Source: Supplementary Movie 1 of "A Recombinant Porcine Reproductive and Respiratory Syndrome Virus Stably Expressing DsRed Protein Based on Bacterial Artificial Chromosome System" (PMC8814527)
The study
The authors build an infectious clone of a highly pathogenic porcine reproductive and respiratory syndrome virus (PRRSV, strain SD16) carrying the gene for the red fluorescent protein DsRed as a separate transcription unit, and test the resulting virus, rSD16/TRS2-DsRed, in cultured cells.

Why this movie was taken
It is the live-cell imaging test of the reporter virus. MARC-145 cells (African green monkey kidney line) were infected at an MOI of 0.01 in a 35 mm dish and kept at 37°C with 5% CO2. Red is DsRed made from the viral genome; it is not described as fused to a viral protein, so it marks cells expressing the reporter, not individual virus particles. Grey is phase contrast. Single panel. One image per minute; the text says 3 h, but the printed clock runs from 00:00:00 to 03:46:40. The time after infection at which filming began is not clearly stated. Scale bar 50 µm.

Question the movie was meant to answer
Where is the DsRed signal in the infected culture, how does it behave over time, and can it be used to follow infection in living cells?

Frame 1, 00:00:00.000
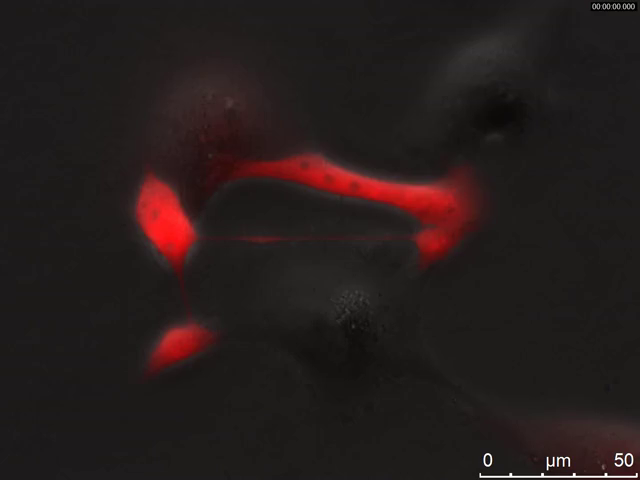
PRRSV is a positive-strand RNA virus that replicates in the cytoplasm and makes a nested set of subgenomic mRNAs by discontinuous RNA synthesis, in which the common 5' leader is joined to a downstream body sequence at a transcription-regulating sequence (TRS). Here DsRed has its own transcription unit, so a bright cell is one in which the viral polymerase has copied the genome and made subgenomic mRNA. DsRed matures slowly and is long-lived, so it reports accumulated expression, with a lag. The movie tests whether this signal can follow infection in living cells.

Infection is already well established in several cells. DsRed fills their bodies diffusely, as expected of a soluble protein, apart from small round dark spots that are probably vacuoles or other compartments excluding it, or possibly nucleoli. Neighbouring cells are dim or unlabelled; they may be uninfected, too early in infection, or out of focus.

The labelled cells are narrow and widely spaced, perhaps from retraction during cytopathic effect. Threads still join them: one about 70 µm long spans the gap from the compact cell to the far cluster, with a spindle-shaped swelling along it, and a shorter one runs to the cell below. DsRed inside the threads shows that they contain cytoplasm. In other work PRRSV RNA and nucleocapsid protein were found in actin-rich nanotubes between MARC-145 cells (PMC9143920), but these threads could also be retraction fibres or division remnants, and one frame shows neither open continuity nor transport.

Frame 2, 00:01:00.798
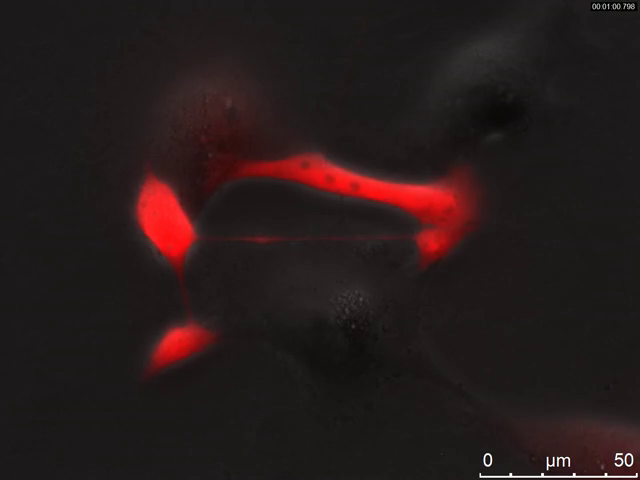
The infected cells hold steady over this minute: their bodies and both threads keep their shape and attachments, so any retraction is slow on this timescale. DsRed jumps by roughly a quarter to a third in bright and dim cells together, but new synthesis cannot explain so fast and synchronous a step because DsRed matures over hours. A change in exposure, focus or video encoding is much more likely, and the compact cell is now bright enough to hide its own dark spots.

The swelling on the long thread stays within about a micrometre of its earlier place. Motor-driven cargo moving at around 1 µm/s, as known from other cells, would have travelled tens of micrometres, so the swelling is either paused, moving very slowly, or a fixed local widening filled with cytoplasm. The three dark spots in the elongated cell also keep their positions, so they are lasting regions that exclude DsRed, not passing vesicles. Their stability fits nucleoli or settled vacuoles and does not separate the two.

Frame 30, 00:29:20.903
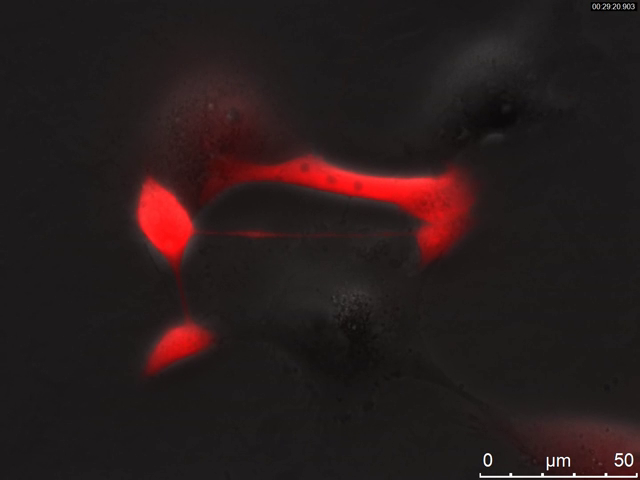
The infected cells are still remodelling, slowly and locally, so strong DsRed expression has not yet stopped cell-shape change. At the far end of the elongated cell, the notch separating it from the smaller lobe narrows and fills over tens of minutes, leaving a broad, mottled, fan-shaped mass. Probably actin-driven spreading, or one cell sliding over the other, brings them together. Fusion is not shown: diffuse DsRed cannot reveal a membrane between overlapping cells, and a focus change could add to the apparent joining. The compact cell becomes slightly more angular, perhaps as cortical tension shifts between its attachments.

Both threads survive, and the long one shifts with its anchoring cells. Its swelling ends only about 2 µm nearer the compact cell and looks flatter, which favours a cytoplasm-filled widening over actively hauled cargo. The dark spots also persist. The dim upper cell's DsRed is slightly clearer, but its granules are sharper too, so focus may explain this rather than new expression.

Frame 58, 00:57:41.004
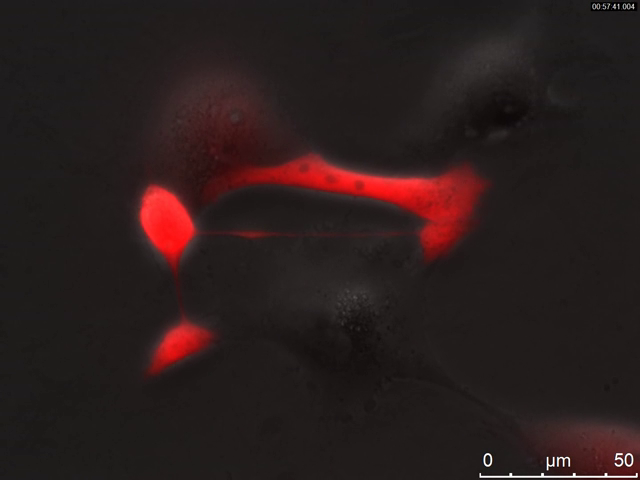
The infected cells now diverge: one pushes its edge outward while others draw in. The far end of the elongated cell extends a pointed sideways protrusion about 5 µm over roughly the first 20 minutes, then largely holds it. A few tenths of a micrometre per minute fits slow actin-driven protrusion, so this cell, despite heavy DsRed expression, probably still has the ATP and cytoskeleton to move.

The compact cell does the opposite. Its free upper tip retracts about 2 µm and blunts, its body rounds, and its phase halo strengthens, while the stalk toward the lower cell stays attached. Cortical contraction is likely; it could be early cytopathic rounding, but ordinary loss of adhesion looks the same. The dim corner cell also withdraws its near margin by about 4-5 µm, so retraction is not confined to the brightest cells.

In the far cluster, the smaller lobe is again set off by a notch and a faint seam, which argues against the fusion left open earlier. The long thread's swelling creeps only another 1–2 µm, and DsRed brightness shows no clear rise.

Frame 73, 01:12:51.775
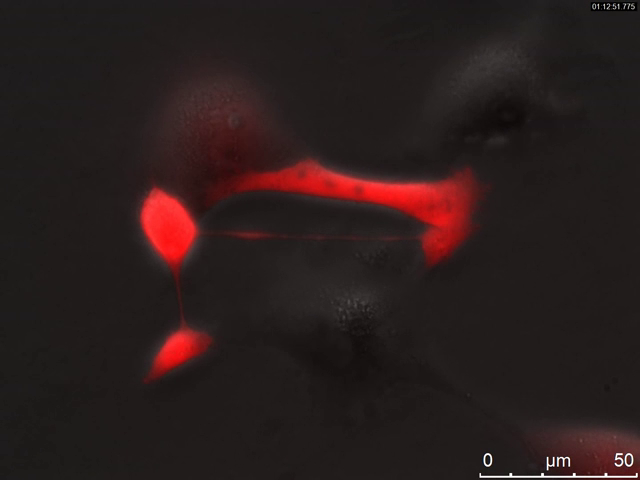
The infected cells keep reshaping slowly without detaching, so there is still no sign of synchronous cytopathic collapse. In the compact cell, the cone of cytoplasm feeding the stalk shortens gradually into the body, leaving a thinner, more abrupt strand to the lower cell. Cortical tension is probably redistributing cytoplasm around this anchorage. The body is now more angular, with corners at its attachments, so the earlier rounding has not progressed; that weakens early death as its explanation.

At the far end of the elongated cell, the sideways point fades from about four minutes into the interval and stays as a faint, ragged remnant. It may be thinning or retracting, but the whole field slides by about 1 µm and neighbouring cells change contrast over the same minutes, so a focus change probably contributes.

The long thread tilts and stays attached: relative to the dish, its end at the compact cell rises about 1 µm while its far end drops slightly less. Its swelling barely moves; the compact cell's corner advances about 1 µm toward it. This again favours a local widening over transported cargo. DsRed shows no clear rise or spread to another cell.

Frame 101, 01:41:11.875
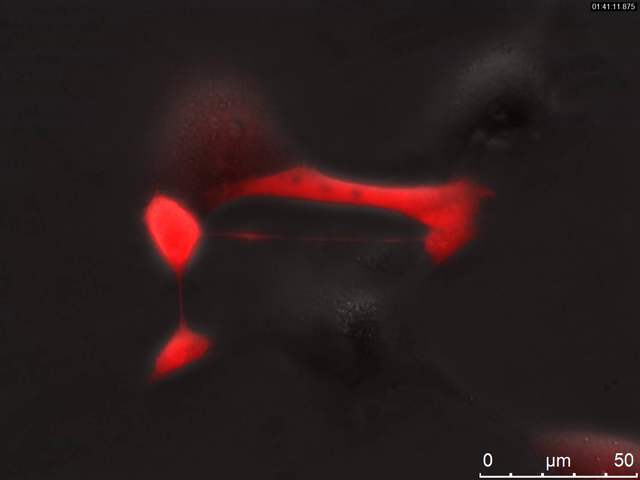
The infected cells still redistribute their edges rather than collapse. At the far end of the elongated cell, the upper ragged horn withdraws while a narrow finger reappears sideways within about 10 minutes and then persists. It reaches out from the same site, to about the same distance, as the earlier point that had faded. So this patch of margin probably kept its actin-rich protrusive machinery, and the earlier fading was a thinning or focus change more than a loss of motility. Late in the interval, the smaller lobe draws in its tapered lower tip and becomes rounder and more mottled, as expected if local adhesion weakens; early cytopathic rounding is possible but unproven.

The compact cell moves slightly closer to the lower cell, and their stalk shortens by roughly 1–2 µm without slackening, which suggests it is under tension. In the elongated cell, the dark spots and the bulge beside them shift together by about 2 µm, so the spots probably ride with the cell body rather than moving as separate vesicles.

The long thread's swelling barely moves, and DsRed shows no clear rise or spread to another cell.

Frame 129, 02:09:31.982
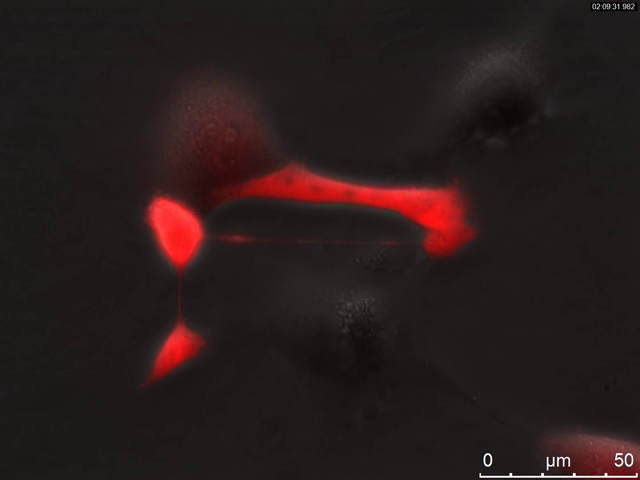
The infected cells keep redirecting their edges, and the long thread's contents now genuinely move. The swelling shifts about 3.5 µm toward the compact cell, nearly all in the last 10 minutes, while that cell's corner advances only about 1 µm and the thread's far anchor stays nearly still. A second, fainter bead near the far anchor turns at the same time and starts the same way, by about 1.5 µm. This weakens the fixed-widening idea and suggests one process acting along the thread. At about 0.3 µm/min the swelling is far slower than fast motor transport, though mitochondria in nanotubes between cardiac cells average only about 1 µm/min (PMC5833423). Tension-driven drift of membrane and cytoplasm is likely; slow or intermittent hauling remains possible.

At the elongated cell's far end, the sideways finger withdraws and the margin draws in, while a blunter point appears lower down, on the smaller lobe, from about mid-interval. That lobe is reshaping, not simply rounding up to die. The bulge and dark spots again shift together by about 2 µm, so they still ride with the cell body. The lower cell narrows and lengthens its tail as its stalk straightens, consistent with continued tension.

The dim upper cell becomes slightly brighter as its outline begins to tighten, but no new cell becomes DsRed-positive.

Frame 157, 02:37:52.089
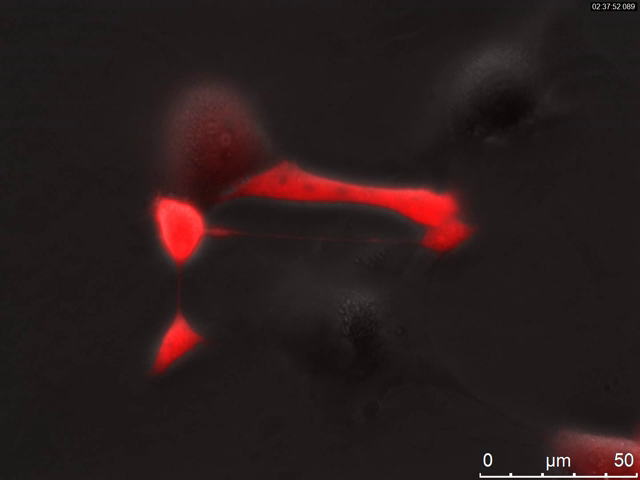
The long thread's swelling has now reached the compact cell. After nearly pausing for about five minutes, it moves about 6 µm at roughly 0.3 µm/min, while the cell's corner advances only about 1 µm, so the fixed-widening idea no longer holds. The second bead near the far anchor travels about 5 µm in the same direction over the same minutes. Two beads 45-50 µm apart moving together point to a pull or flow along the whole thread, from membrane tension or slow actin flow, more than to separate cargoes. DsRed now joins the swelling to the corner, and the rest of the thread looks fainter. The movie does not show the swelling entering the body, and DsRed cannot say whether virus travels with it.

The elongated cell pulls in at both ends. Its near tail thins and withdraws about 2 µm, mainly in the second half, and its far margin retreats slightly, sharpening the notch beside the smaller lobe. The lower cell also reverses, retracting its tail by about 4 µm while its stalk holds. The dim upper cell contracts too: its outline shrinks by roughly a tenth, its phase halo brightens and its DsRed looks denser, as expected of a cell starting to round. Contraction now outweighs protrusion, perhaps as adhesion weakens with infection, but no cell detaches.

A blurred DsRed-bearing object appears at the field edge beside the corner cell in the last minutes; it is probably a labelled cell or fragment arriving, not a cell in view turning positive.

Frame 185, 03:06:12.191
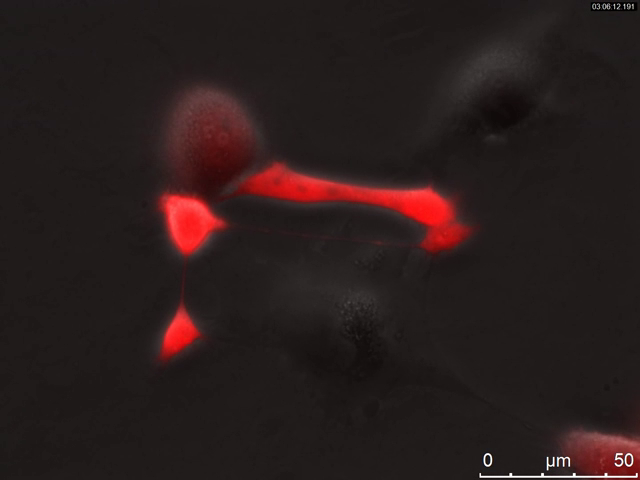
The compact cell now takes the long thread's swelling into its own outline. The swelling's outer tip stays almost fixed while the cell body moves about 3 µm toward it, and by the last 10 minutes the faint spindle has become a bright cone continuous with the cell. So the last stage is the cell advancing, probably by cortical flow and thread tension, rather than further cargo travel. DsRed continuity shows that the cone contains cytoplasm but not that its contents mix with the body's. As the swelling joins the cell, the second bead stops following: it slips back about 2 µm toward the far anchor in the first 10 minutes, then holds. The pull along the thread therefore paused or rebalanced on contact, perhaps as tension was released.

The lower cell draws in its tail by about 4 µm and moves toward the compact cell, whose lower edge also rises about 3 µm. Their stalk keeps its length and stays straight, so they are probably mechanically coupled.

The elongated cell's dark spots and bulge again shift together, by about 2 µm toward its near end, while its far margin becomes smoother beside the smaller lobe. The dim upper cell keeps tightening and brightening, and the corner cell draws its near margin in by about 2 µm, so they too are probably rounding. The labelled object at the field edge spreads further into view, still out of focus, then begins to fade. No cell detaches or, within view, newly becomes DsRed-positive.

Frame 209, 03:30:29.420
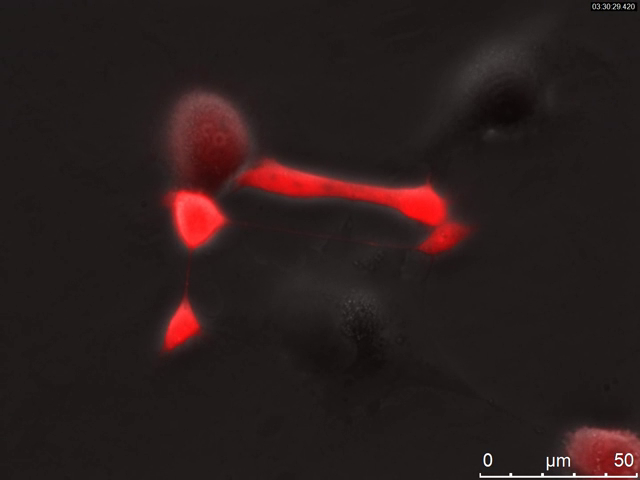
The compact cell completes its absorption of the swelling: over roughly the first 12 minutes the cone widens and merges into the body, leaving a blunt corner that still holds the long thread. The corner stays nearly fixed while the body moves about 2 µm toward it, and a dim fringe lags at the opposite upper edge, probably retraction fibres at old adhesions. So the cell is shifting its mass forward, not only contracting. The lower cell follows by about 2 µm with their stalk still taut, supporting mechanical coupling. The thread's remaining bead, still for the first half, sets off again toward the compact cell, moving about 2 µm.

The dim cells are now clearly rounding. The upper cell's outline shrinks by a further tenth or so, its edge sharpens and its phase halo brightens, and the corner cell pulls its near margin in by about 3 µm and leaves fine spikes, probably retraction fibres. Both look brighter in DsRed while the elongated cell does not, so the illumination has not simply risen; thickening, focus or new expression could each contribute.

The elongated cell's dark spots ride a little over 1 µm toward its near end as its far margin draws in by about 2 µm. The smaller lobe stays anchored and narrows, so the notch deepens, further evidence against fusion.

DsRed reveals no spread to another cell.

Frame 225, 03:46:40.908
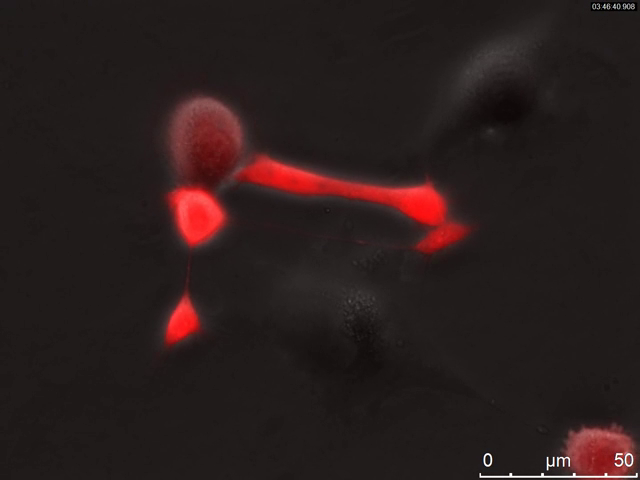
The long thread is still carrying cytoplasm at the end. Its second bead continues toward the compact cell by about 3 µm, mostly in the first half of the interval, while the cell's corner and the thread's far anchor stay almost fixed. This is the bead's second advance: it moved with the swelling, slipped back when the swelling joined the cell, waited, then set off again. Its speed, up to about 0.3 µm/min, matches the first swelling's, which suggests a shared slow and intermittent process such as membrane tension or actin flow. Delivery of its contents, or of virus, is not shown.

The lower cell draws its tail in by about 2 µm, with its stalk still straight. The dim upper cell's outline tightens by only another 1-2 µm, but its phase halo and DsRed keep brightening, so it is now a compact, rounded body. The corner cell also rounds; its spikes persist, and small round knobs appear on its margin in the last minutes, perhaps blebs. Both fit rounding with weakened adhesion, though focus contributes.

DsRed has tracked these infected cells' shape and contacts for nearly four hours, without showing spread to a new cell or lysis.

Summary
PRRSV copies its RNA in the cytoplasm, and here one subgenomic mRNA makes DsRed, so glowing cells are expressing the viral genome. Infection was established before filming. At 00:00 DsRed filled several bodies and two threads, one about 70 µm long.

For the first two hours the labelled cells mainly redirected their edges: a far-end protrusion grew by 00:57, faded, and was a finger at the same site by 01:41. The dim corner cell was already drawing in. After about 02:10 contraction dominated. The elongated cell shortened, the smaller lobe became distinct, and the lower cell drew in its tail, rising with the compact cell as their stalk stayed straight. The dim upper cell rounded from about 02:10, its outline shrinking by more than a third between 01:41 and the end while its phase halo brightened; the corner cell became compact and spiky by 03:30.

The long thread's swelling, almost still at first, set off near 02:00, reached the compact cell by 02:38 and was absorbed by 03:30. A second bead moved with it, slipped back about 2 µm when it joined the cell, paused, and advanced again from about 03:20. No cell visibly lysed or detached.

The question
Partly answered. DsRed lies throughout the bodies of labelled cells and inside their threads, apart from small dark spots (00:00, 00:57). It persists for nearly four hours while following shape change, retraction and thread contents (01:41, 03:06, 03:46), so it can follow individual infected cells.

The movie does not show infection starting or spreading: no unlabelled cell in view becomes clearly positive, and a blurred labelled object at the field edge between about 02:35 and 03:20 only passes by. The dim upper cell's DsRed roughly doubles in brightness from 01:41 to the end, and its summed signal rises by about a third while the elongated cell's does not brighten; but rounding, focus and new expression cannot be separated. The compact cell is largely saturated, so its brightness cannot be read as expression. The jump in the first minute affects every labelled cell and is not biological. Because DsRed is a free protein, it reveals neither virus particles nor their transfer. No uninfected or non-reporter control is shown.

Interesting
1. The thread's swelling and second bead, 45-50 µm apart, move toward the compact cell together at about 0.2–0.3 µm/min from 02:00 to 02:35; the bead recoils when the swelling joins the cell. Membrane tension or actin flow along the whole thread could do this. The shared movement is clear, its cause and any virus transport uncertain. Test with actin and microtubule inhibitors, tagged viral protein, and photoactivation to check continuity.

2. DsRed-positive cells, bright and dim, contract, while the unlabelled granular neighbour changes little. This could be early cytopathic effect, and in other work PRRSV activates apoptosis late in MARC-145 infection (PMC4911139), but excitation of DsRed could selectively damage labelled cells. Moderate confidence in the contrast, low in its cause. Compare mock-infected cells expressing DsRed under identical light, and infected cells imaged rarely, with a death marker.

3. The elongated cell's dark spots travel with its bulge, roughly 9 µm toward the near end by 03:06. They may be nucleoli in a shifting nucleus, or vacuoles carried by the body. Joint movement is fairly certain, identity is not. Test with a DNA dye, nucleolar and lysosomal markers, and z-stacks.

